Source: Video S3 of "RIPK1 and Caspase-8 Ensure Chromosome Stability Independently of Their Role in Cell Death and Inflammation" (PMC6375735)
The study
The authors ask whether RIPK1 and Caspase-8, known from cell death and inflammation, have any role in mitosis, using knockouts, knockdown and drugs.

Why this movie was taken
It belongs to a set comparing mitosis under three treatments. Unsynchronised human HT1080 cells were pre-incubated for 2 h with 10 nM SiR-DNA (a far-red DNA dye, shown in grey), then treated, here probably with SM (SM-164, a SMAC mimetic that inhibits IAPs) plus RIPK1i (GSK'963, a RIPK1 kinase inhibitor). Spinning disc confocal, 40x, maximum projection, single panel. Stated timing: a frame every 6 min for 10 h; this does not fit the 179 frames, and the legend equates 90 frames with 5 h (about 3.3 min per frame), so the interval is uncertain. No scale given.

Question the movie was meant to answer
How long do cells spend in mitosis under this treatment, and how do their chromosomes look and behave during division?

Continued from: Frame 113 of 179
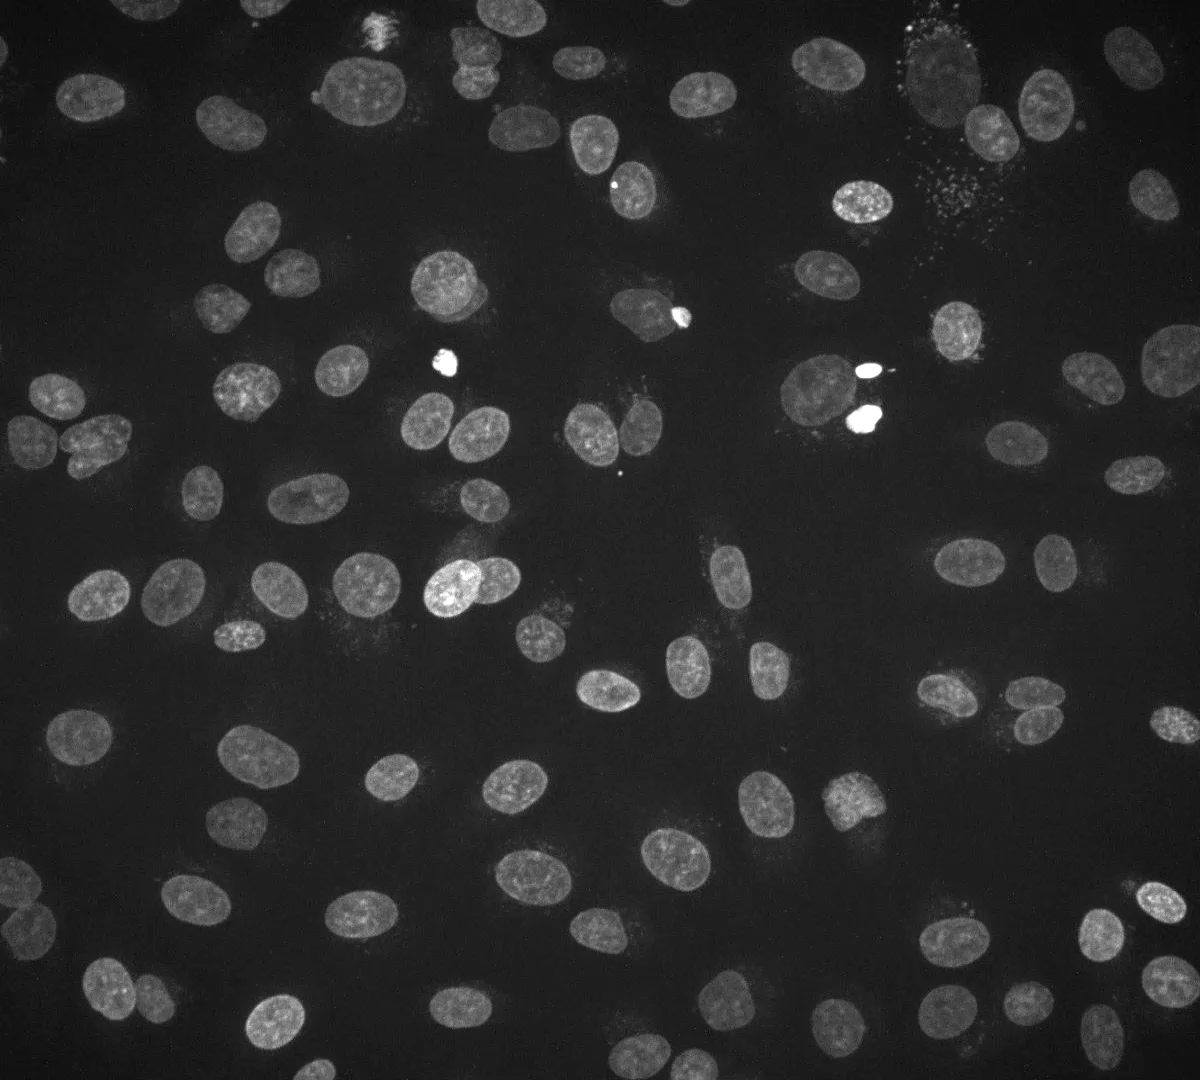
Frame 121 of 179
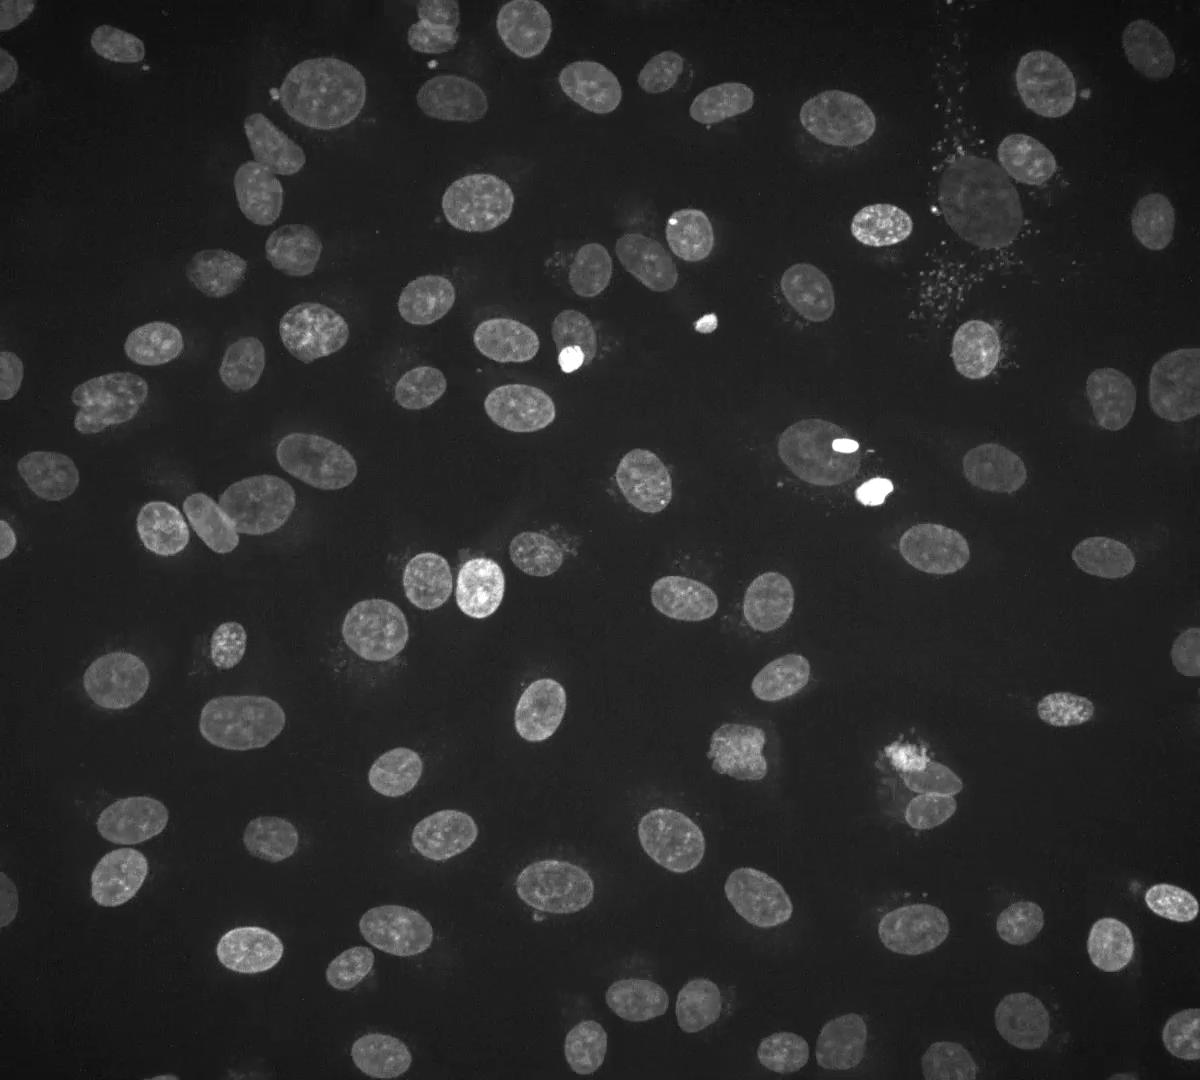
A second cell has broken down its nuclear envelope and is trying to align its chromosomes. Beside the touching pair of smooth nuclei, its nucleus was bright-rimmed and indented at frame 113, still intact at 116, then a clumpy condensed mass at 117. At 121 the chromosomes form a rough cluster with spiky protruding arms, so this is prometaphase, kinetochores presumably still gaining spindle attachments. At about 13 or 24 minutes since breakdown, it is not delayed.

The earlier mitotic cell held a plate until 116. At 117 its DNA was stretched crosswise to that plate, with strands running lengthwise, and at 118 it was again one compact mass with a projecting arm. This looks like another anaphase held back by bulk bridging, about 9 frames (30 or 54 minutes) after breakdown, although a plate swinging round could look similar. It left the field by about 120, so its outcome is lost.

The sisterless nucleus is squarish and lobed again and remains single. The remnant beside the dim angular nucleus has separated, arguing against uptake; the isolated one now overlaps another dim nucleus. I see no clear new death.

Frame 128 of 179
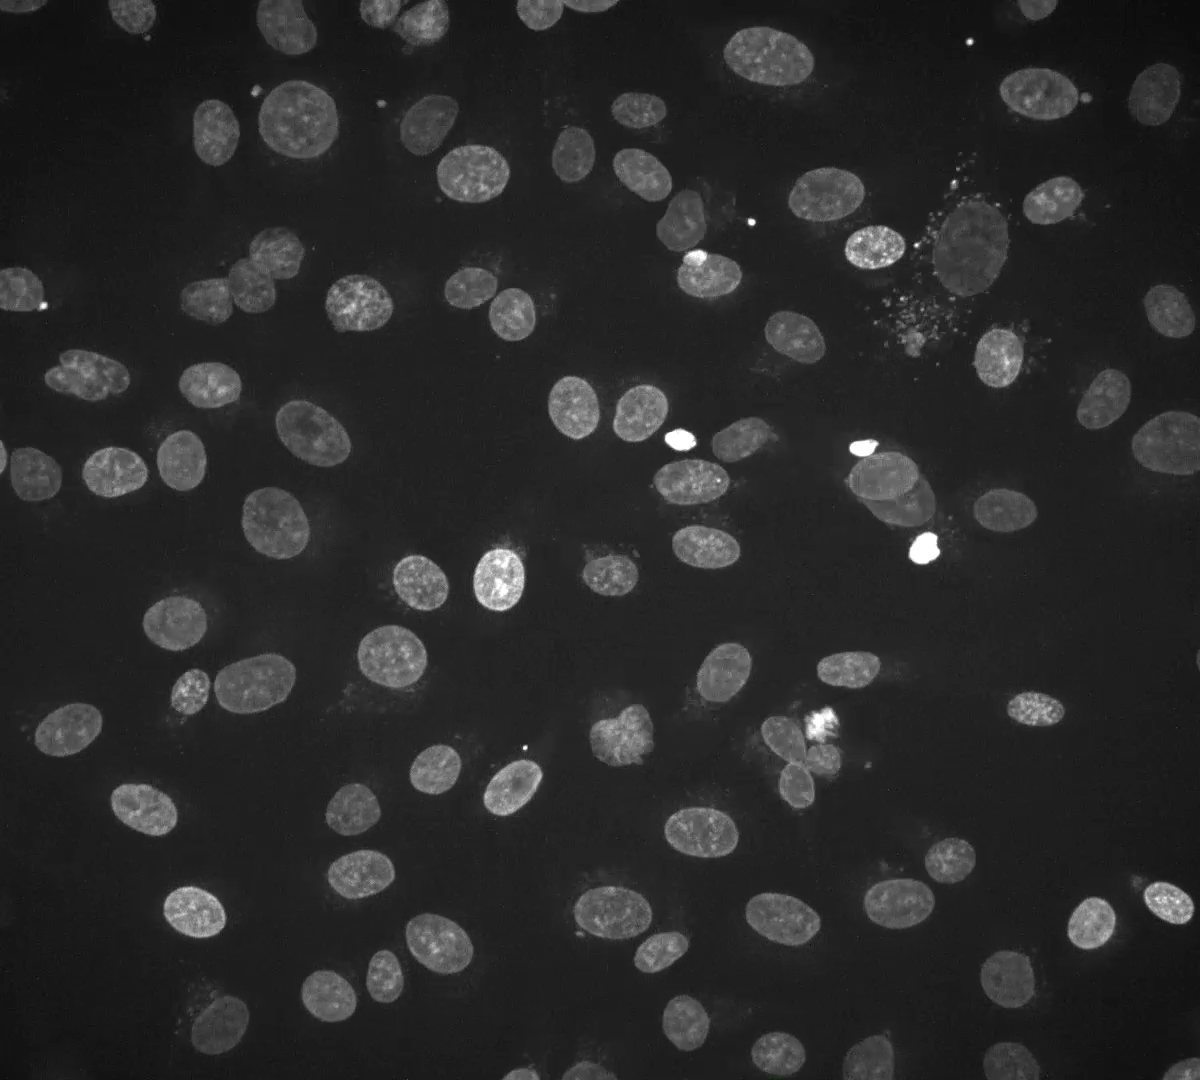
The cell dividing beside the touching pair of nuclei has still not separated its chromosomes, so its checkpoint is probably still holding back anaphase. Its chromosomes stay in a ragged cluster through frame 126, draw into a narrow band by 127, and at 128 form a compact block with protruding arms, a rough metaphase at best. Eleven frames after breakdown (36 or 66 minutes), this is slower than most divisions here, though similar to the doubtful neighbour. Poor kinetochore attachment could explain it, but one cell cannot show a drug effect. The dim, small nucleus newly visible beside it is not a daughter, because the chromosomes remain condensed; it was probably hidden beneath them.

The sisterless nucleus remains single and deeply notched 30 frames after decondensing, further favouring failed division.

Dead remnants keep changing partners: the one over a dim nucleus has come free, and the one over the large faint nucleus has slid off, arguing against engulfment. I see no clear new entry or death.

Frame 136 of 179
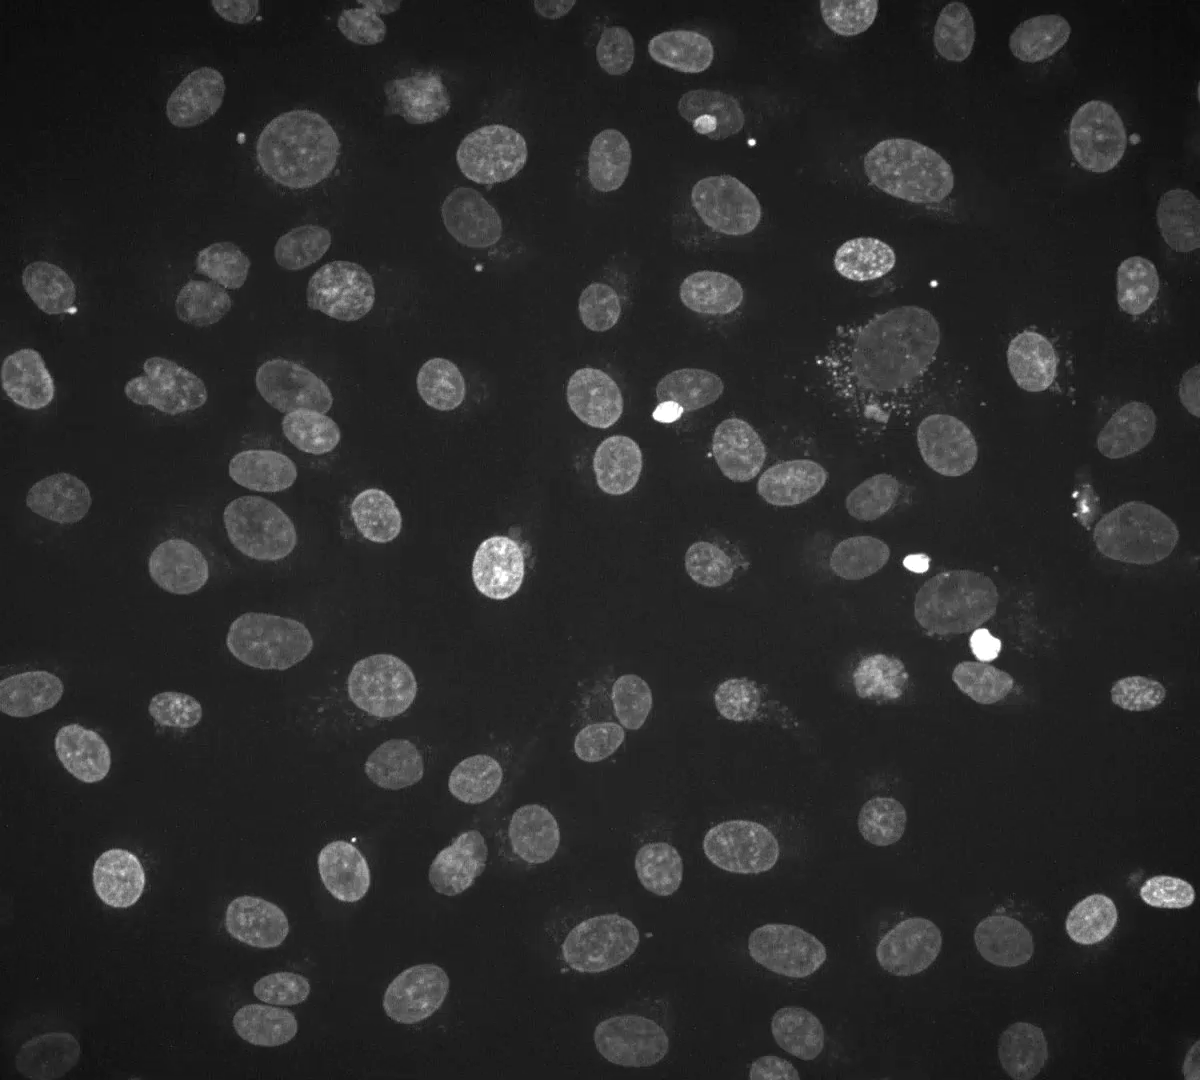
The cell that was holding back anaphase has now left mitosis, apparently without dividing. Its chromosomes lengthened at 129 without parting, contracted into a bar by 132 and were softer at 133. By 134 they had loosened into one broad, dimmer, textured mass, with no separated sister at 136. Its DNA signal is about 1.2 times that of the nucleus before mitosis, so both sets are probably still there. Breakdown to decondensation took about 17 frames (56 or 102 minutes), the slowest exit followed here. It may have slipped out as cyclin B fell without sister separation, or failed to segregate or complete cytokinesis.

This is the fourth single-mass exit, after the doubtful neighbour, the multi-lobed edge cell and the older sisterless nucleus. A ragged, textured nucleus re-entering from the upper edge may be a fifth, the cell lost at about frame 120, but its identity is uncertain. The pattern could reflect the treatment, but SiR-DNA and imaging light alone can block segregation and cytokinesis in other lines (PMC10509460). The older sisterless nucleus persists, now elongated.

A fragmented, bright-speckled body beside a large nucleus near the field edge appeared by frame 132, probably drifting debris. I see no clear new entry or death.

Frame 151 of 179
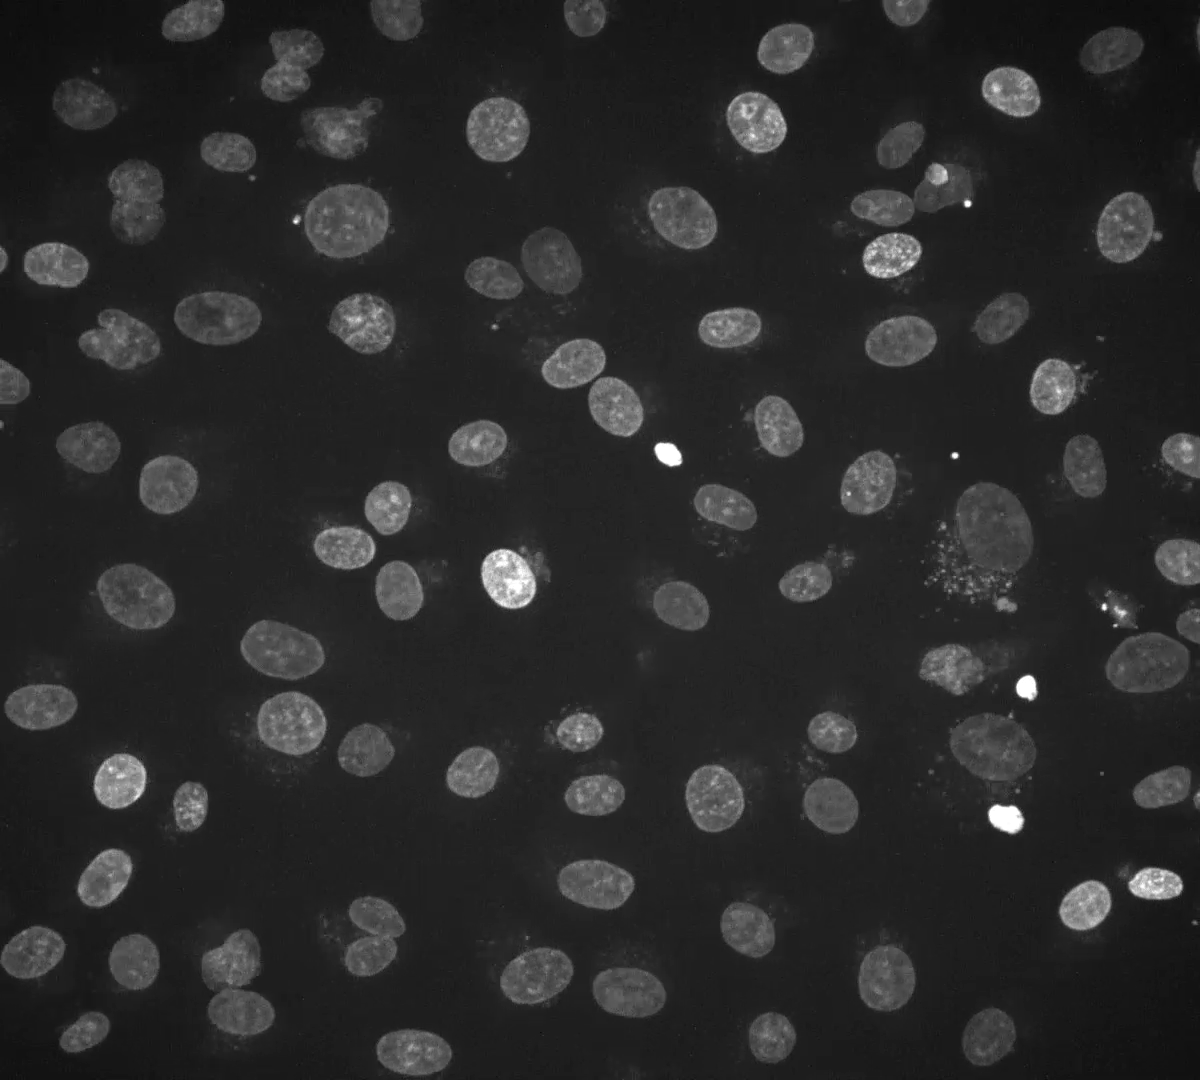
The cell that left mitosis without dividing has re-formed one misshapen interphase nucleus, which strengthens the case for failed division. About 17 frames after decondensing (56 or 102 minutes), its DNA has flattened into a single ragged, notched mass. No sister has slid out, and the dim neighbour has migrated away. Mitotic slippage or failed cytokinesis could both leave one cell with doubled DNA. The older sisterless nucleus is still single and deeply cleft. The ragged nucleus from the upper edge now carries a small lobe, suggesting poor nuclear reassembly, though its mitotic exit was out of view.

No cell visibly enters mitosis. None has since frame 117 (34 frames, 112 or 204 minutes), and entries were commoner early on. The treatment, or DNA damage from dye and light, could slow entry; in other lines SiR-DNA lowers mitotic entry without lengthening mitosis, though at far higher doses (PMC5962532). This field alone cannot tell these apart.

One remnant keeps pace with its dim, migrating nucleus, favouring uptake or adhesion. The large faint nucleus carries a perinuclear patch of puncta, probably lysosomal dye or ingested DNA. I see no clear new death.

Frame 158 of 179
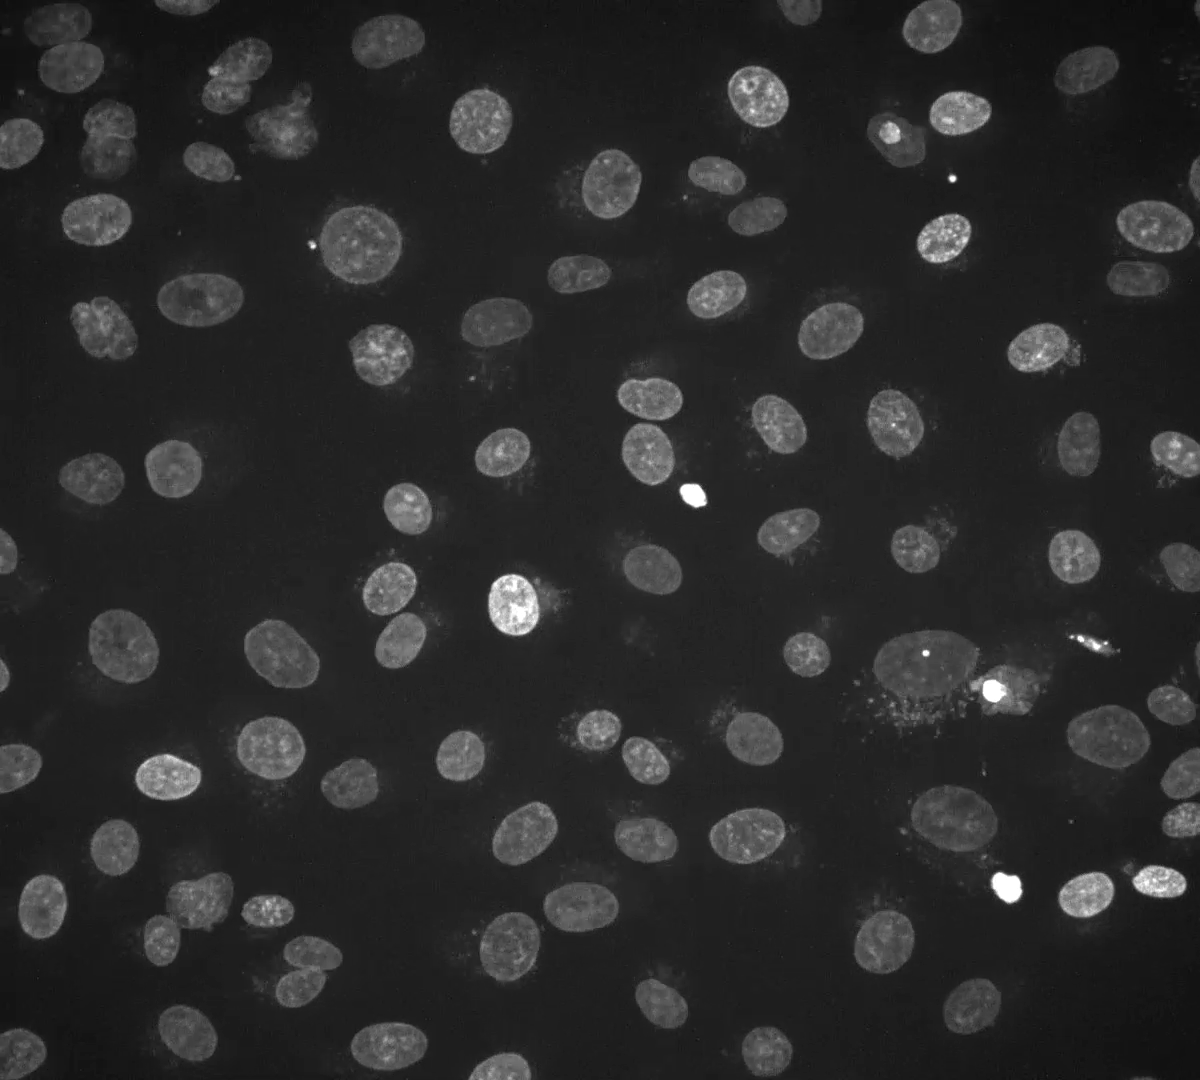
The failed-division cells stay in interphase with misshapen nuclei, so whatever went wrong at exit has not been repaired. The recently exited cell still holds one ragged mass with no sister, though a bright dead remnant now overlies it. The older sisterless nucleus remains squarish and notched, and the nucleus from the upper edge keeps its small lobe. No cell visibly enters mitosis, stretching the gap to 41 frames (135 or 246 minutes), still without a control.

One nucleus of a central touching pair gains a smooth notch by 156. Folds preceded mitosis earlier, but its chromatin has not condensed, so pressure from its neighbour or cytoskeleton is as likely.

The large faint nucleus migrates up to the ragged one, and its puncta travel with it, favouring material inside that cell, probably lysosomal. It also carries a small bright body picked up by 155. The remnant on the dim angular nucleus now sits over its centre, still consistent with uptake or adhesion. I see no clear new death.

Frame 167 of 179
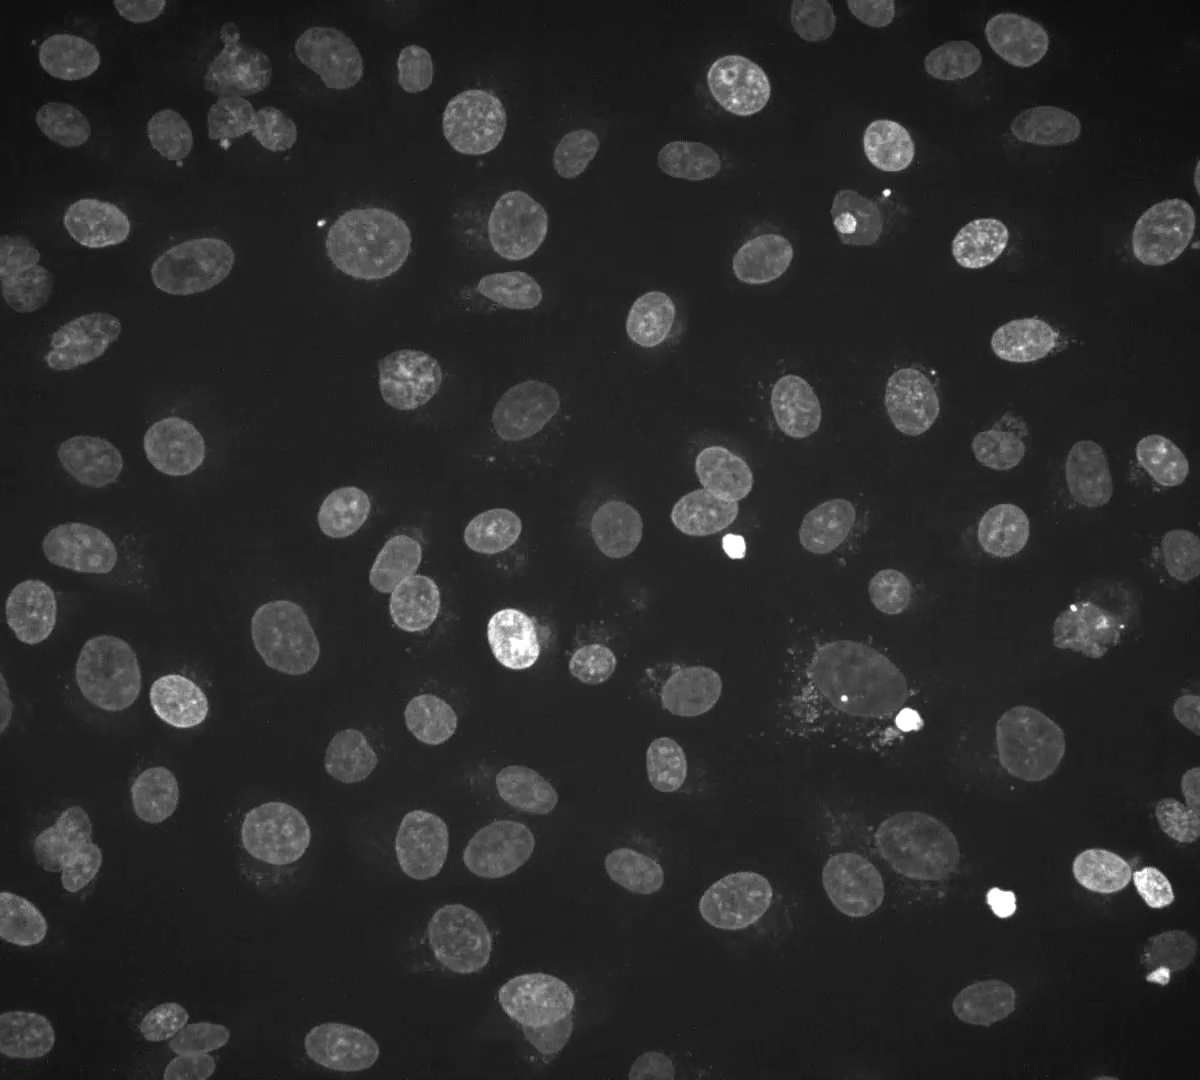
The cells remain in interphase, and no nucleus visibly condenses or divides. The entry gap since frame 117 is now 50 frames (165 or 300 minutes), which makes chance less convincing, though drug, light and dye effects remain inseparable here. In the central touching pair, the notch smooths out by about frame 163 without condensation, and the two nuclei then overlap. That fits mechanical deformation, not prophase.

The most recent failed-division cell still has one ragged nucleus as it migrates, now with bright puncta on it. An elongated piece of debris reached it and broke into dots by about 164, so these are probably adherent or ingested DNA rather than its own chromatin fragmenting. The upper-edge nucleus keeps its small lobe while passing its neighbours, confirming a lasting defect.

The large faint cell moves away carrying its puncta, the small bright body and the remnant that I placed over the ragged nucleus, so that remnant more likely belongs with the faint cell, adherent or engulfed. I see no clear new death.

